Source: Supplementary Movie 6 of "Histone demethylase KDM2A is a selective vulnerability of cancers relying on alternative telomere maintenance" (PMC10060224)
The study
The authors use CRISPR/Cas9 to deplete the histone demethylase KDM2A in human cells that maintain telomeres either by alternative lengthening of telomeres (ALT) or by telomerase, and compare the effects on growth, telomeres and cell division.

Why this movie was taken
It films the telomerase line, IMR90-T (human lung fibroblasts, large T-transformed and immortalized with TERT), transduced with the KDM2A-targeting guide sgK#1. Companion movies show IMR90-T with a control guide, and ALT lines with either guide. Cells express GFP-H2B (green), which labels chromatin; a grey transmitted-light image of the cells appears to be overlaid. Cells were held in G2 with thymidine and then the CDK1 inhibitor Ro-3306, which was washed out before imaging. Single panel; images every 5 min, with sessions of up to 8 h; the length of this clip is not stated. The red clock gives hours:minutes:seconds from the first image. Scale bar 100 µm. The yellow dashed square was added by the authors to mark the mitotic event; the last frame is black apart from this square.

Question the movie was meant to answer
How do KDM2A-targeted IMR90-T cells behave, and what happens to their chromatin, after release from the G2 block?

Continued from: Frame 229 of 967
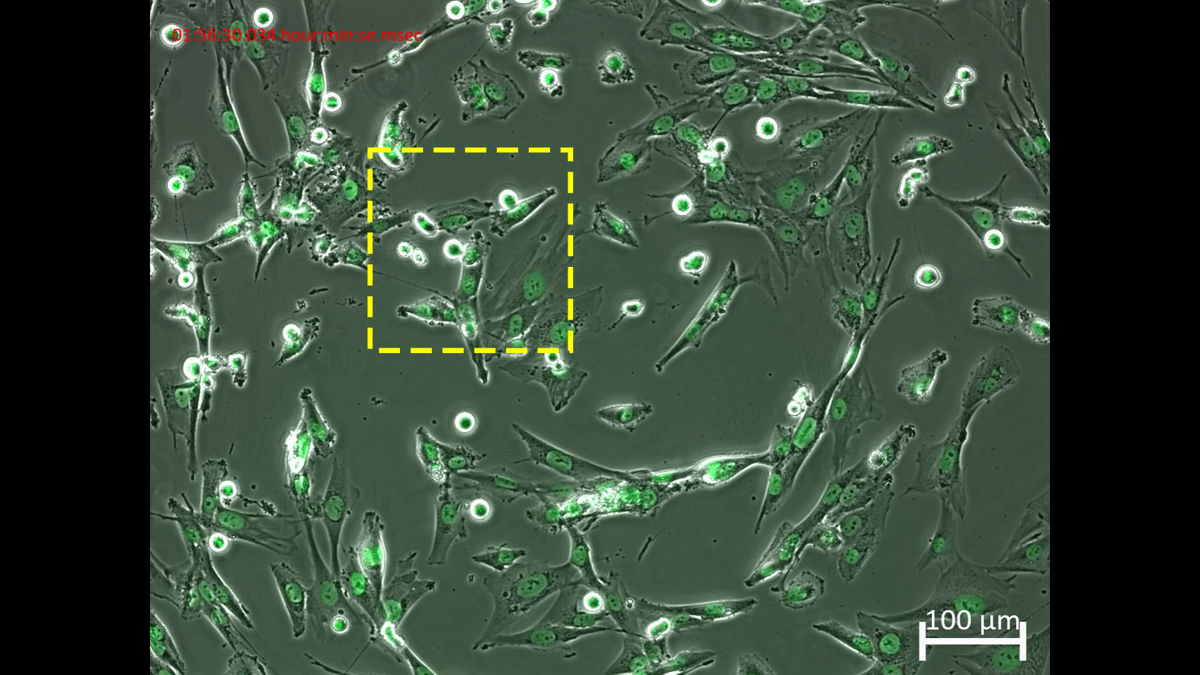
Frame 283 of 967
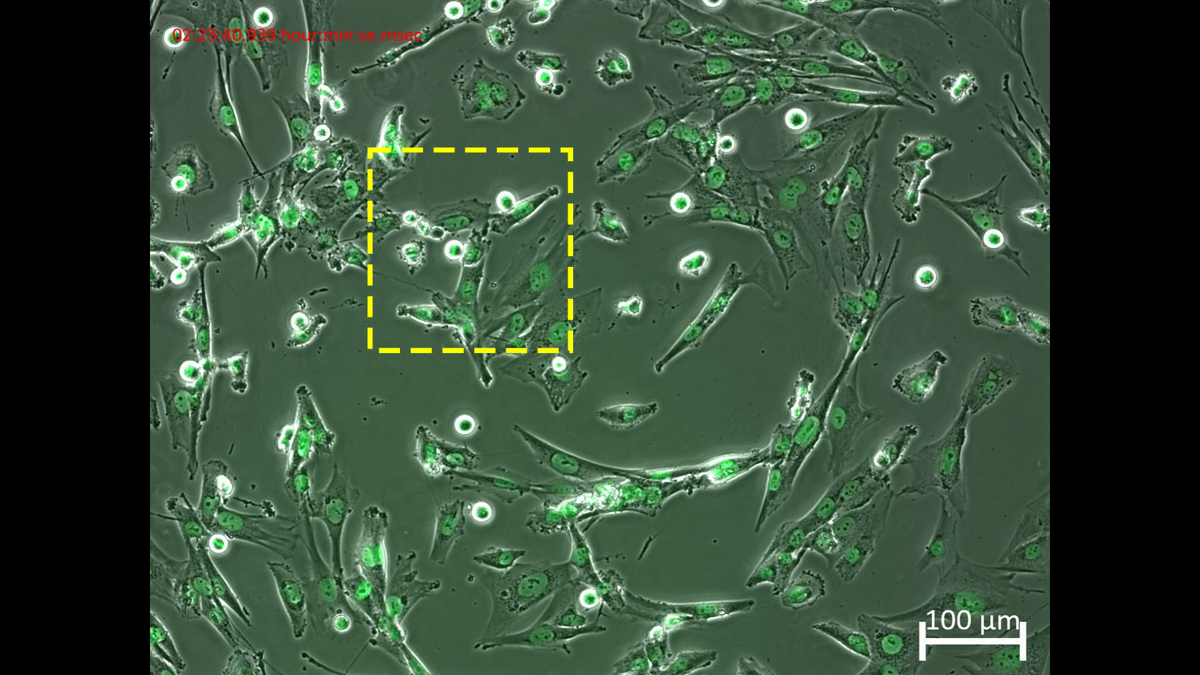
The marked group is completing another division while one earlier division may be failing. The oval cell keeps a single H2B bar near one end while it stretches and bends until 2:17. At 2:20 two H2B sets of nearly equal signal stand apart, and by 2:23 they lie in separate blebbed lobes, with a third lobe free of H2B. So the slow lengthening came before anaphase, and chromosome separation itself was quick; the odd shape probably comes from uneven cortical tension, not death.

The newer sisters draw together, and by 2:11 their two H2B masses lie side by side within one ragged outline. They could be overlapping, or the furrow may be regressing before abscission. Poor attachment could contribute: in human fibroblasts, abscission stalls without adhesion [PMC5823655].

The two remaining marked spheres are mitotic, not merely rounded. The clustered one shows its plate edge-on again from 2:08, nearly two hours after it first formed, and the one on the elongated cell holds a compact ring of H2B.

Elsewhere, a sphere at the lower left divides by about 2:08 and roughens. Below the marked group's flat fibroblasts, a sphere perched beside an interphase nucleus turns intensely refractile by 2:17 without dividing, so detachment or death is possible.

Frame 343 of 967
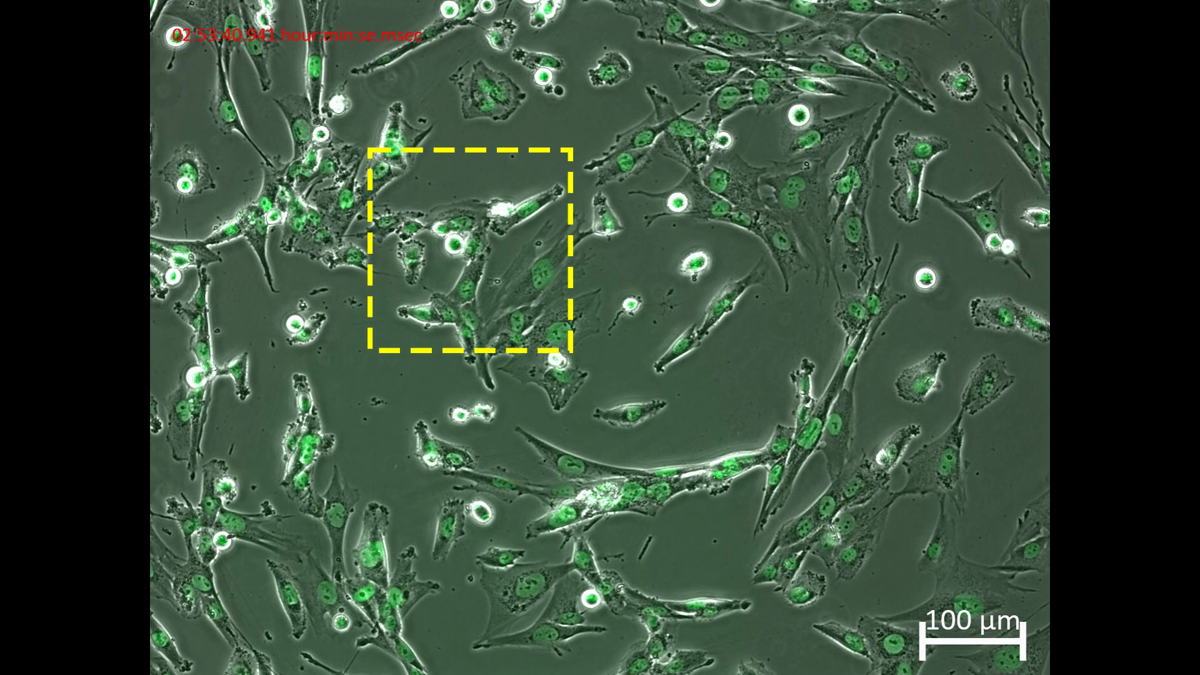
Late divisions continue while most earlier daughters re-attach, so these cells are not leaving the G2 block in step. Between the marked group and the long chain, a long-rounded sphere shows two separated H2B sets at 2:38 and is two cells by 2:44; one daughter then blebs. It evidently satisfied its spindle checkpoint, so its long rounding was not a permanent arrest. A sphere at the right becomes two bodies only at the end, too recently to call division.

In the marked group, the two daughters of the bent cell spread apart along their neighbours, each with its own H2B mass, which confirms that division. The earlier sisters that drew together still share one ragged outline as it elongates, so failed abscission becomes likelier than chance overlap.

The sphere on the elongated cell holds its H2B ring until about 2:29, then becomes a bright, ragged mass from 2:32 without resolving into two daughters. Apoptotic blebbing or mitotic exit without cytokinesis is plausible, but halo could hide a division. The clustered sphere keeps a condensed plate for almost all of this interval, well over two hours after it formed, so its anaphase is probably being held back by the checkpoint.

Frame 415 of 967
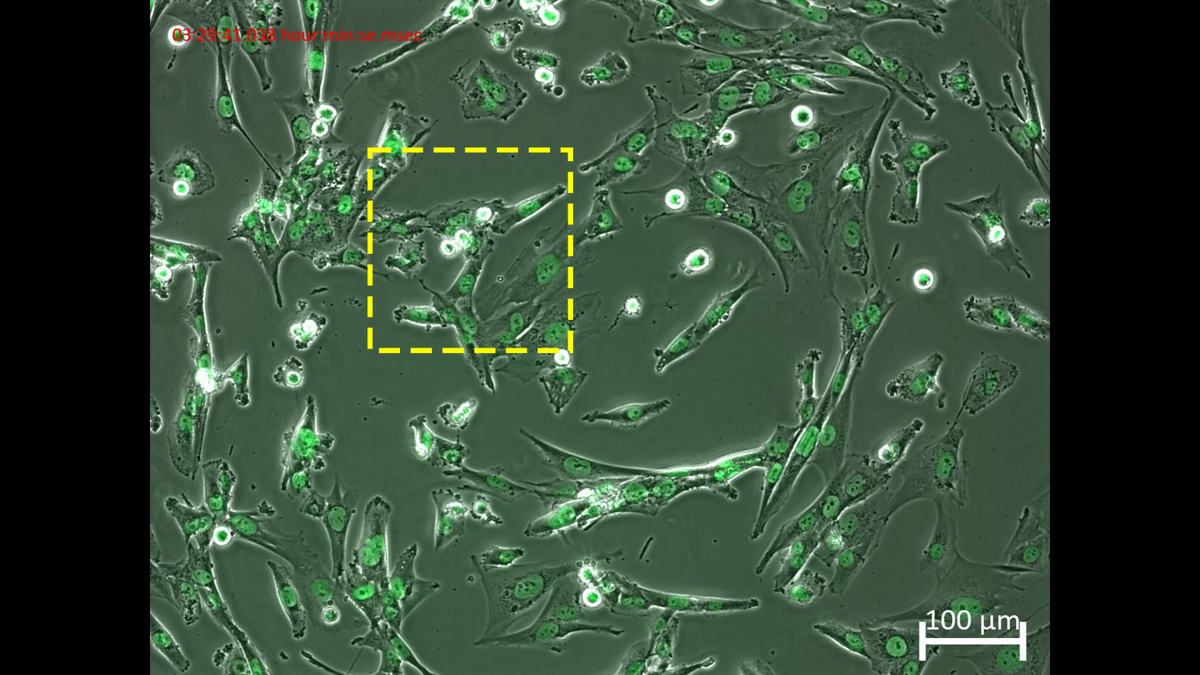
A marked cell that has been in mitosis for about three hours finally divides. The clustered sphere bulges at about 3:24, and two smaller touching spheres with H2B sit in its place by 3:27. Its chromosomes had been condensed at a plate since about 0:26, so it did not enter late: its metaphase was held for three hours and then released, most simply by delayed spindle-checkpoint silencing. Halo hides how the chromatin was shared.

Its neighbour on the elongated cell shrinks from a ragged mass to a small refractile body, with no two daughters in view. That leans toward apoptosis, though a rounded daughter or mitotic-exit failure remains possible.

Outside, a sphere below the marked group lengthens with two H2B sets at about 2:56 and becomes two ragged bodies, consistent with late division. The pair that divided between the group and the long chain does not stay apart: by about 3:14 its products are drawn into one ragged outline. This is a second likely case of regression, or of weakly attached sisters pulling together before abscission. To the left, an elongated cell detaches from its neighbours and rounds up by 3:30; mitotic entry and loss of adhesion both fit. Several spheres remain undivided.

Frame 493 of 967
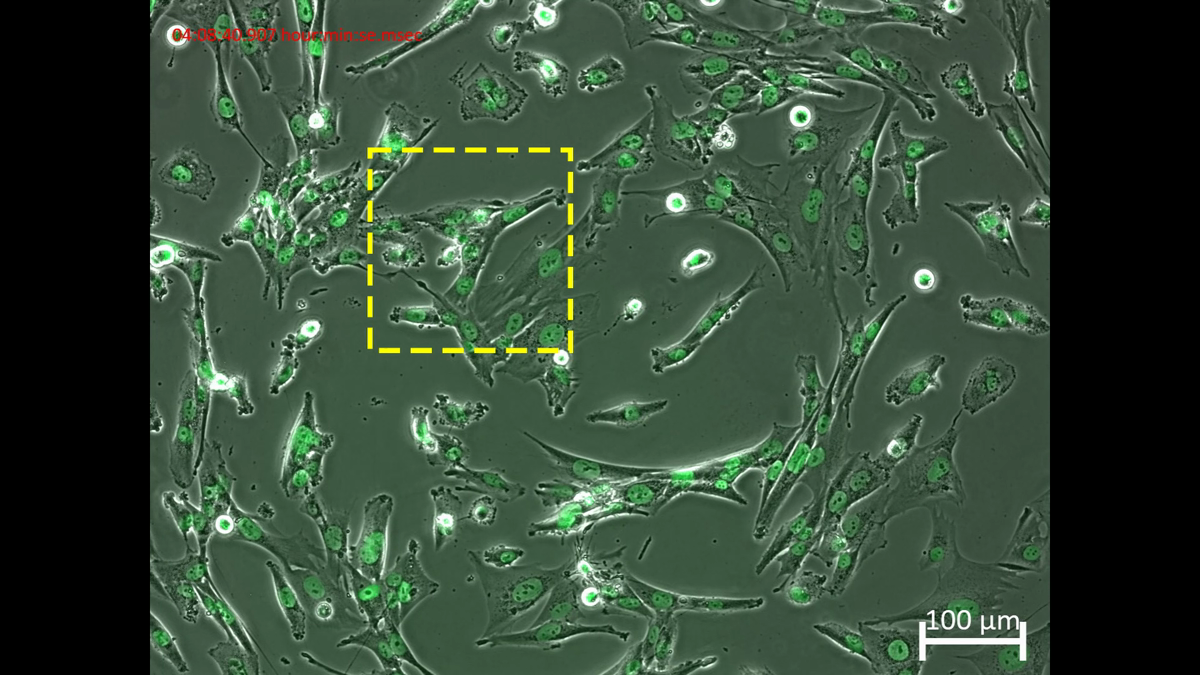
Mitotic exit and recovery now dominate, with no unambiguous new division in these 39 minutes. In the marked group, the two small spheres lose their smooth outlines and settle as ragged cells against their neighbours. This fits re-attachment after the late cytokinesis, though they overlap too much to follow each one. The small refractile body on the elongated cell flattens with H2B still visible, so my leaning toward apoptosis there was probably wrong. The two sisters that drew together still share one ragged outline holding two H2B masses, which favours a binucleate cell.

Outside, a compact cell to the left of and below the marked group turns oval by about 3:49 and then stretches into a spindle, presumably as integrin adhesions re-form. The lobed cell above it compacts into a bright sphere with a single small H2B mass, so it has not visibly shared its chromosomes.

Recovery is not universal: one small sphere in the upper fibroblast layer breaks into a bubbly mass around 4:02, suggesting apoptosis, although a blebbing mitotic exit is possible. Several spheres have stayed round for hours. In those at the lower left and right, H2B is still a small bar or compact mass, so these are in prolonged mitosis rather than rounded interphase.

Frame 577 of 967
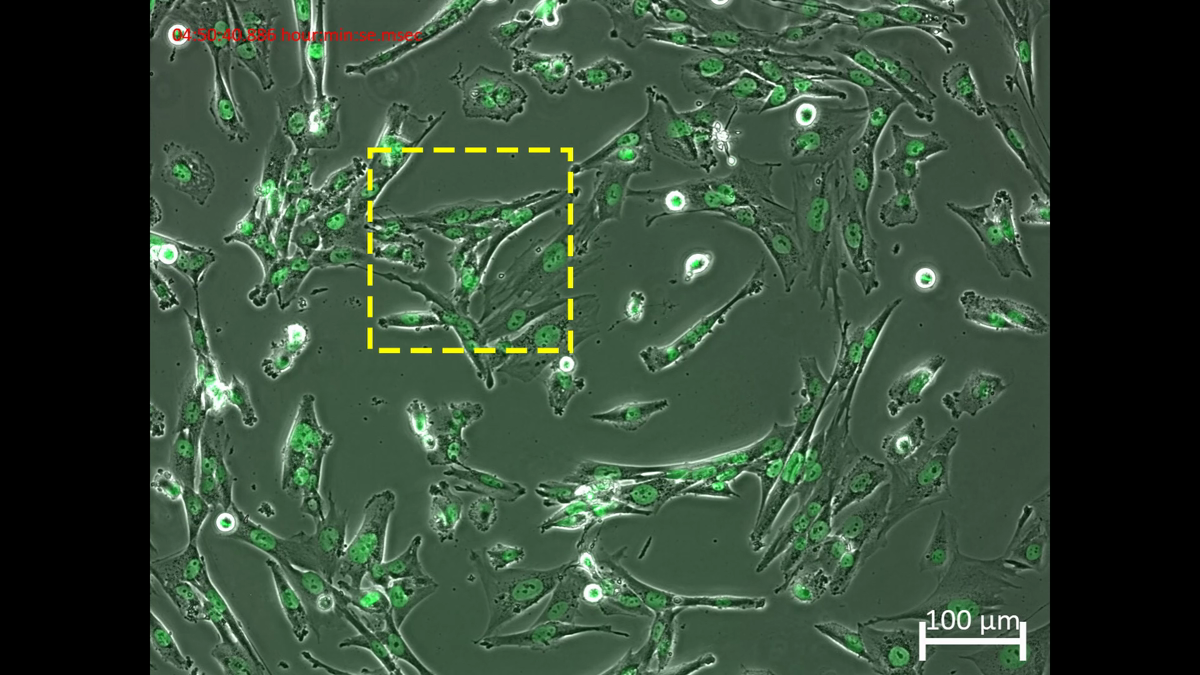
The cells are mainly re-forming their adhesions after mitosis. In the marked group, most ragged cells lose their refractility and flatten into slender fibroblasts along their neighbours, with H2B in separate, mostly oval nuclei. This fits cells back in interphase and strengthens the case that their blebbing was recovery, not death. The exception is the pair of sisters that drew together: two H2B masses still sit inside one ragged outline, nearly two and a half hours after they merged, so failed cytokinesis is now the simplest reading.

Outside, the bubbly cell in the upper fibroblast layer collapses by about 4:30 into a thin, beaded string of vesicles that persists, while its H2B fades out. That favours apoptotic fragmentation over a blebbing mitotic exit. Spreading also remains unstable: the new spindle to the left of the marked group shortens back against its bright partner.

A small sphere above the crowded cluster looks double around 4:37, then turns ragged, possibly a late division. Several other spheres stay single and refractile. Those at the right, the lower left and the upper fibroblast layer still hold condensed H2B, so they remain in mitosis rather than merely detached.

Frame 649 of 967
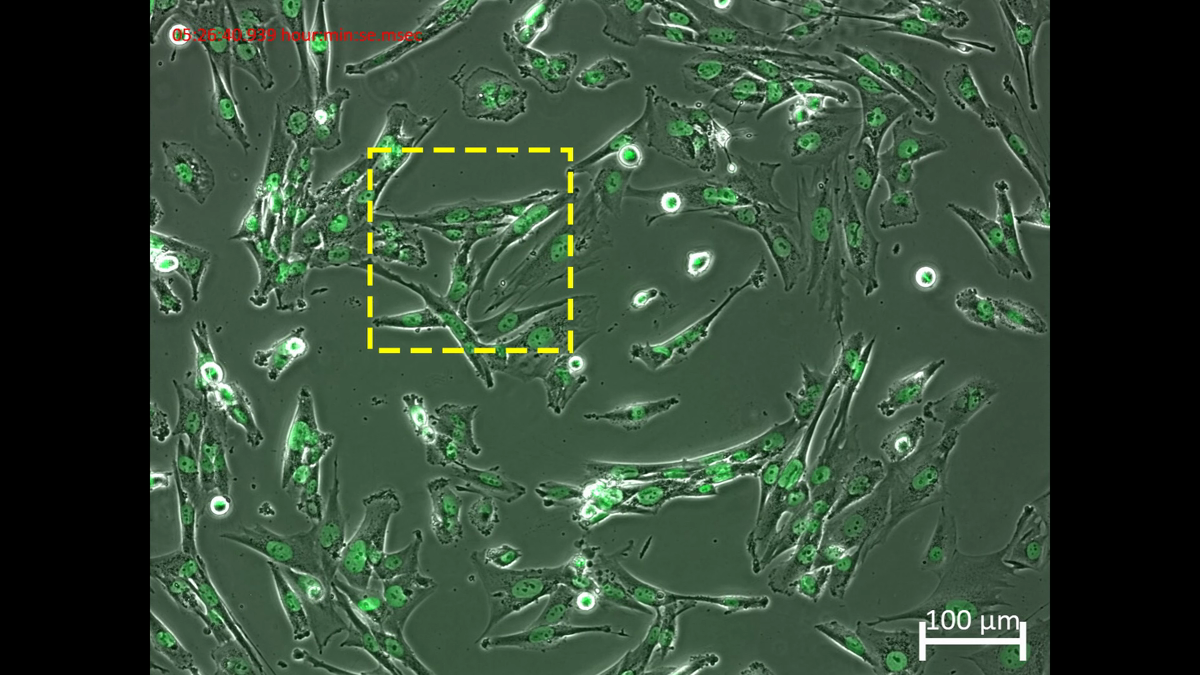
A cell that has been in mitosis for more than four hours divides. In the upper fibroblast layer, a smooth sphere has held condensed H2B since about 0:32, when its plate was seen edge-on. It is still single at 4:50 and becomes two bodies, each with H2B, by 4:57; the pair is ragged by 5:26. That is cytokinesis after a very long metaphase, followed by cortical relaxation, so its delay lay inside mitosis and its checkpoint was eventually satisfied.

Other cells are only now rounding. One beside the marked group's upper corner draws in its spread body over about 20 minutes and is a refractile sphere with compacting H2B by 5:26, so mitotic entry is likely. In the left-hand column, a ragged cell becomes a smooth sphere by about 5:03, and late entry is plausible there too.

In the marked group, one slender cell contracts briefly around 4:57, then stretches out again within minutes. That is probably unstable adhesion rather than mitosis; most others remain flat, with interphase-like nuclei, although the merged sisters still share one outline. Several outside spheres, including those at the lower left and right, keep condensed H2B and stay undivided, so prolonged mitosis continues in them.

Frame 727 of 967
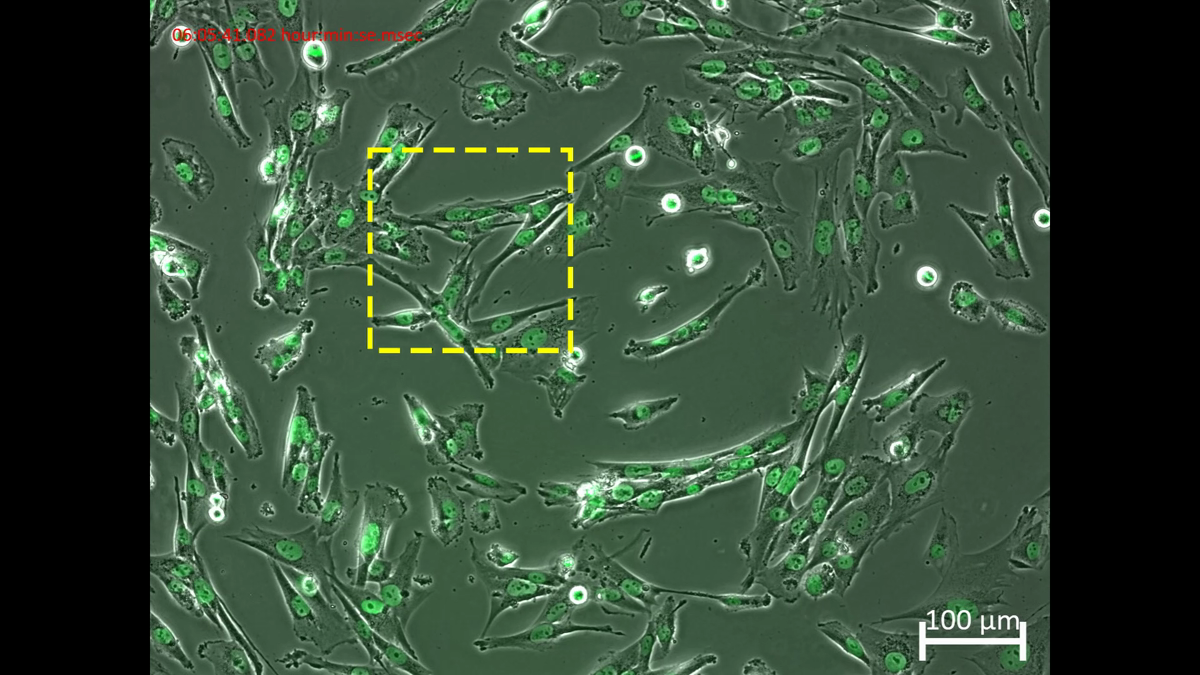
Late mitotic exit continues six hours after the first image, with fresh cells still rounding. At the lower left, the sphere with compact H2B is single until about 5:56, widens at 5:59, and is two small touching spheres by 6:05, each with H2B signal. Its H2B has been condensed since about 0:11, so this cell spent nearly six hours in mitosis. Delay inside mitosis, not late entry, explains it, and its spindle checkpoint was not permanently blocked.

In the left-hand column, another sphere turns oval by about 5:33, is two by 5:40, and has flattened along its neighbours by 6:05. It had rounded only at about 5:03, so ordinary and very long mitoses occur in the same field. The pair in the upper fibroblast layer also re-spreads.

Spread cells at the top left and right edge round up late in the interval, plausibly entering mitosis. The sphere at the marked group's upper corner has a sharp edge-on plate from 5:32 and stays single for about 40 minutes, still ordinary timing. The marked cells stay mostly flat with interphase-like nuclei. Division continues despite the KDM2A guide, but exact chromosome sharing remains unproven.

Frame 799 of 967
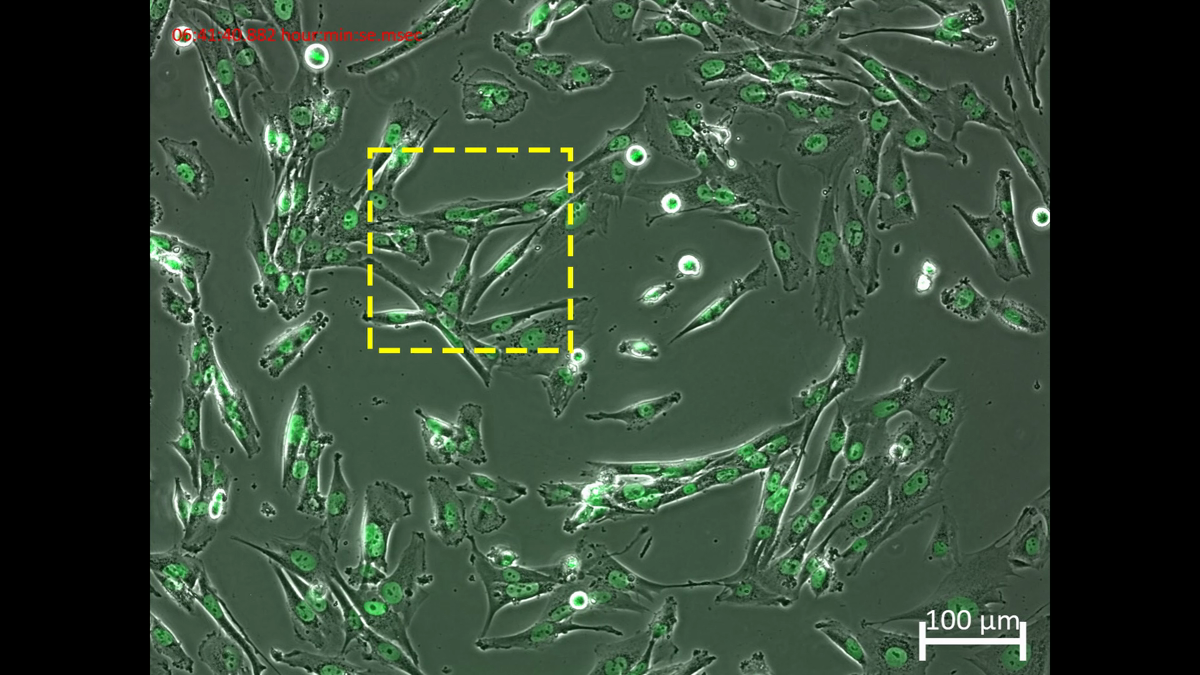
Late anaphase and cytokinesis continue beside re-adhesion. To the right of the open central gap, a sphere that has held a plate since about 1:56 shows two H2B sets of nearly equal signal at 6:17 and is two ragged bodies by 6:32. It had been in metaphase for over four hours, so its checkpoint held for that long and was then satisfied. In the left-hand column, a rounded cell shows two compact H2B masses side by side from about 6:11, probably separated chromosome sets, although overlapping cells are possible. The lower-left daughters do not spread apart; by 6:32 both H2B masses lie in one oval body, another possible failure to complete abscission.

In the central gap, an elongated form containing several H2B bodies comes apart between 6:29 and 6:35, leaving a shorter spindle and a compact, refractile cell. Adhesion loss or late sister separation could explain this. The lobed cell above it rounds into a sphere, possibly entering mitosis.

The sphere near the marked group's upper corner keeps its edge-on plate for more than an hour, so mitotic delay is the best reading. At the top left, the newly rounded cell has also formed a plate. The marked cells stay flat and interphase-like, with one narrowing into a spindle.

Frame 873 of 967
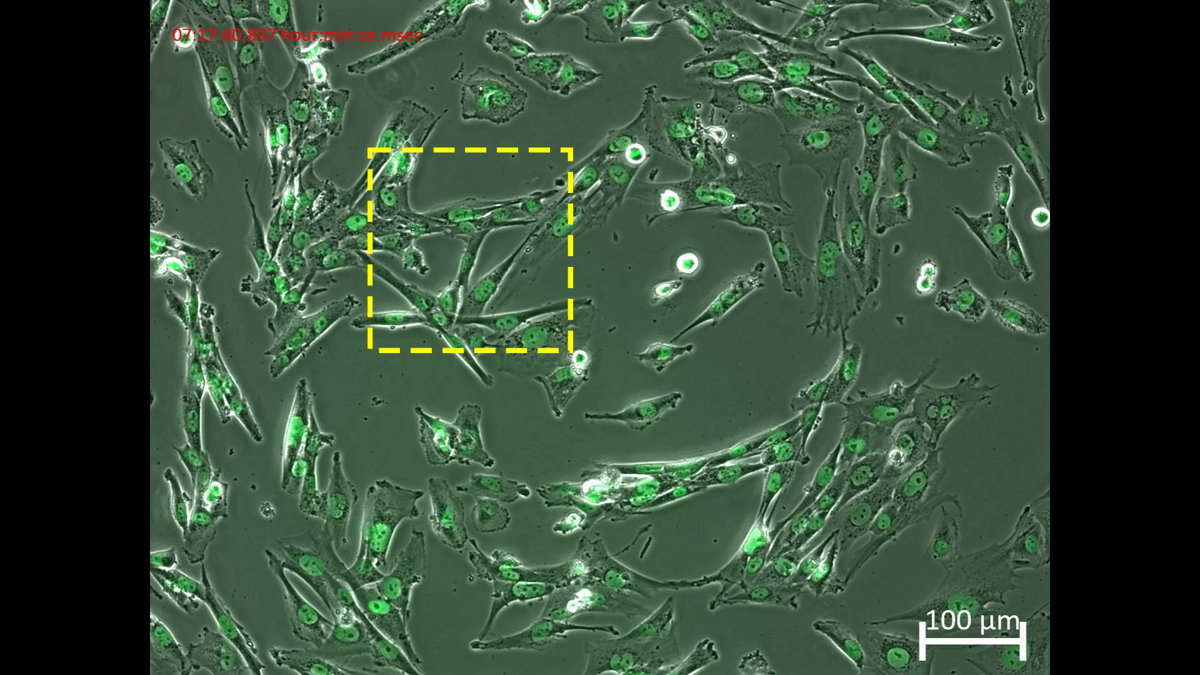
Late mitotic exit still trickles on past seven hours, while most cells keep rebuilding adhesions in interphase. At the top left, a sphere that rounded at about 6:02 and formed a plate shows two H2B sets at 6:50, is two cells by 6:56, then becomes an elongated, ragged pair. Its roughly 50 minutes from rounding to anaphase is far shorter than the longest mitoses here, so late entry, rather than delay within mitosis, explains its timing. Near the bottom of the field, a smooth sphere is still single at about 7:05 and is two bodies with ragged edges by 7:12, which fits cytokinesis.

The compact cell in the central gap spreads into a spindle around one nucleus by 6:54, supporting adhesion recovery. Beside the long chain, a cell with unusually large, lobed H2B slides down its neighbours, then contracts and brightens. It could be entering mitosis, and a polyploid nucleus is possible, but overlapping nuclei could look similar.

The sphere at the marked group's upper corner keeps a single, condensed plate after about 110 minutes, so its metaphase is delayed. The pair to the right of the central gap rests together as touching spheres. The marked cells stay flat with nucleolar gaps, and one spindle broadens again.

